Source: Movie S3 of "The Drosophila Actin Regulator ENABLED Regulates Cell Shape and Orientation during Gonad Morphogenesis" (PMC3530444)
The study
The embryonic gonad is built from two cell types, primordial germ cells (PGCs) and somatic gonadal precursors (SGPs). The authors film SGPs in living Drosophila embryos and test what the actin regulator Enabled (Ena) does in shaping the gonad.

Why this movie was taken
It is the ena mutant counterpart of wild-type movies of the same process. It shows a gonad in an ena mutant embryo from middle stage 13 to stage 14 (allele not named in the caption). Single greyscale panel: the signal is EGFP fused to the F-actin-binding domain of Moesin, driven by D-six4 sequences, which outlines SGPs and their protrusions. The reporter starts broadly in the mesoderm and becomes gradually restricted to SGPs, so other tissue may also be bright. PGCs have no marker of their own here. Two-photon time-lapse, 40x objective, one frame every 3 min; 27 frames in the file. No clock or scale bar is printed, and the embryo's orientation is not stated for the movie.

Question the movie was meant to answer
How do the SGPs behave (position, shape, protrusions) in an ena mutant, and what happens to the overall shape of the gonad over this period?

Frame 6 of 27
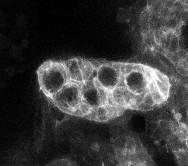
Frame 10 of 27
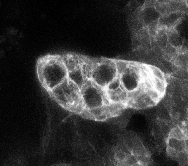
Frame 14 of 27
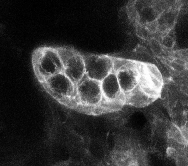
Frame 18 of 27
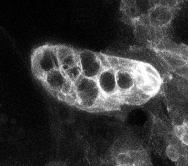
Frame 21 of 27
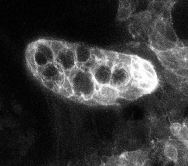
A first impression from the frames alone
A PGC-poor, elongated somatic cell group becomes a brightening, dome-shaped actin-rich cap while the rest of the gonad does not brighten. Seen: the fan of strands at this end merges and brightens steadily from about frame 10. By frames 18-27 it is a smooth, nearly saturated dome holding a few pale, elongated, roughly parallel cell bodies and no PGC-like profile. The rest of the gonad stays level or dims, so a global brightness change does not explain it. Established: in males, a male-specific SGP cluster joins the posterior gonad and can express Six4 reporters strongly. Inference: this may be that cluster, or ordinary SGPs with rising reporter, piling up or contracting locally. If it is contraction, one pole rounds while the whole organ does not. The notes raise the cap; the added point is that the pole itself becomes smooth and domed without the organ shortening.

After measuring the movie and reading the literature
Bright gonad end is probably the male cluster
In one mutant fly embryo a germ-cell-poor group of cells at one end of the gonad brightens over the first hour and then levels off; it most resembles the known male-specific supporting cells, but the embryo's sex and the cells' identity were not tested.

The fly gonad is made of germ cells and somatic gonadal precursors (SGPs); in males a further cluster, the male-specific SGPs, joins its posterior end. Is the bright cap in this ena mutant gonad that cluster, or a contracting, actin-rich pole? The deciding tests, sex, Sox100B, a z-stack and a non-actin reporter, do not exist for this movie.

What is seen, in one gonad: the pole brightens from 178 to 233 grey levels while the rest of the bright tissue stays at 115-121, a ratio rising from 1.55 to 1.94. Cell interiors brighten as well as strands. But 99% of the net rise is over by frame 20, the zone is already germ-cell-poor and brighter at frame 1, its inner edge stays 30-35 px from the tip, and widths near the tip do not change. So it brightens in place and does not measurably become a dome. Late smoothness is partly saturation. Lack of shortening is real, and the paper already reports that the gonad stays elongated.

One measurement speaks against a pure change in expression: germ-cell dark area next to the cap changed too and tracked cap brightness over frames 1-20 (rho 0.78), with a focus-like step at frames 19-20. Frame-to-frame changes were unrelated (rho -0.06), and dark area fell back after frame 14 while the cap stayed bright. Refocusing may contribute and cannot be excluded.

The male-specific cluster still fits best, about 70%. The transgene uses the third intron of D-six4. The nearest paper, PMC1885258, reports that the enhancer from this intron is strong and rising in male-specific SGPs at stage 13, which join the posterior gonad, with few bright cells in females. The source paper's wild-type Fig S1C shows a bright Vasa-free posterior crescent, and Fig 9I a similar edge.

The counts are mixed: a cap in 0 of 2 wild-type movies, clear in 2 of 5 wild-type gonads in stills, and in 0 of 3 other ena gonads in stills. So the cap is not shown to be specific to ena, nor general in ena. A mixture of males and females would give such a pattern, but no embryo was sexed.

Fig 5J-O displays this cap without comment; no other figure opened plots it. What is left as new is small: one elongated ena gonad carrying a cap that resembles the known male cluster. Cause, identity and sex are inferred. Contraction has no positive support.

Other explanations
(a) Focal shift, stacking or tilt of solid somatic tissue into the section as the main cause: about 17%. For: slow correlation with germ-cell dark area (rho 0.78, frames 1-20), focus-like step at frames 19-20, falling local contrast, no z-stack. Against: no frame-to-frame correlation (rho -0.06); dark area falls back after frame 14 while the cap stays bright; cap brighter from frame 1. It could also add to an msSGP cap.
(b) Ordinary posterior SGPs raising the reporter, either sex: about 9%. For: reporter becomes restricted to SGPs at this time (Fig S1). Against: other SGPs in this gonad stay flat.
(c) Local F-actin accumulation or contraction, perhaps from loss of Ena: about 4%. For: Moesin binds F-actin. Against: interiors brighten too, pole width and gonad length unchanged, similar crescents in 2 of 5 wild-type gonads. Not tested: phalloidin or myosin.
(d) Global gain change: excluded, rest flat.

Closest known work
Nearest: PMC1885258 (opened). Same: Six4 third-intron enhancer, live imaging, high and rising reporter in msSGPs at stage 13, joining the posterior of the male gonad. Differs: nuclear GFP, no ena mutant, no Moesin cap described. Left as new: only that a cap of this look forms in one ena gonad that stays elongated.
PMC3530444 (source, opened): shows the cap (Fig 5) and a wild-type crescent (Fig S1C), describes neither.
PMC4348433 (opened in part): review of Abd-B and posterior male-specific SGPs; no ena, no reporter dynamics.
PMC12264712 (opened by keyword only): six4-nlsRFP marker; no matching body passage.
PMC5127561 (search result only): other gonad-compaction mutants.

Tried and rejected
First two segmentations merged neighbouring mesoderm with the gonad; pole values discarded. A fixed-row area count clipped the cap as it drifted up and gave a false late fall; redone. Doming by tip width: no trend. Focus test: slow correlation, against a pure expression change; no frame-to-frame correlation. My earlier statement that void area shows no steady trend relied on a check's gonad-wide count; the window in a check shows a rise to frame 14 and a fall after, so I withdraw it as an argument against refocusing. Automatic wild-type segmentation was poor, and the blob detector in wild type often picked neighbouring tissue or the image edge, with ratios up to 1.64, so absence in wild type rests on viewed frames. Strand angle about 40-60 degrees in image axes is not the paper's cell-axis measure; nothing drawn from it.

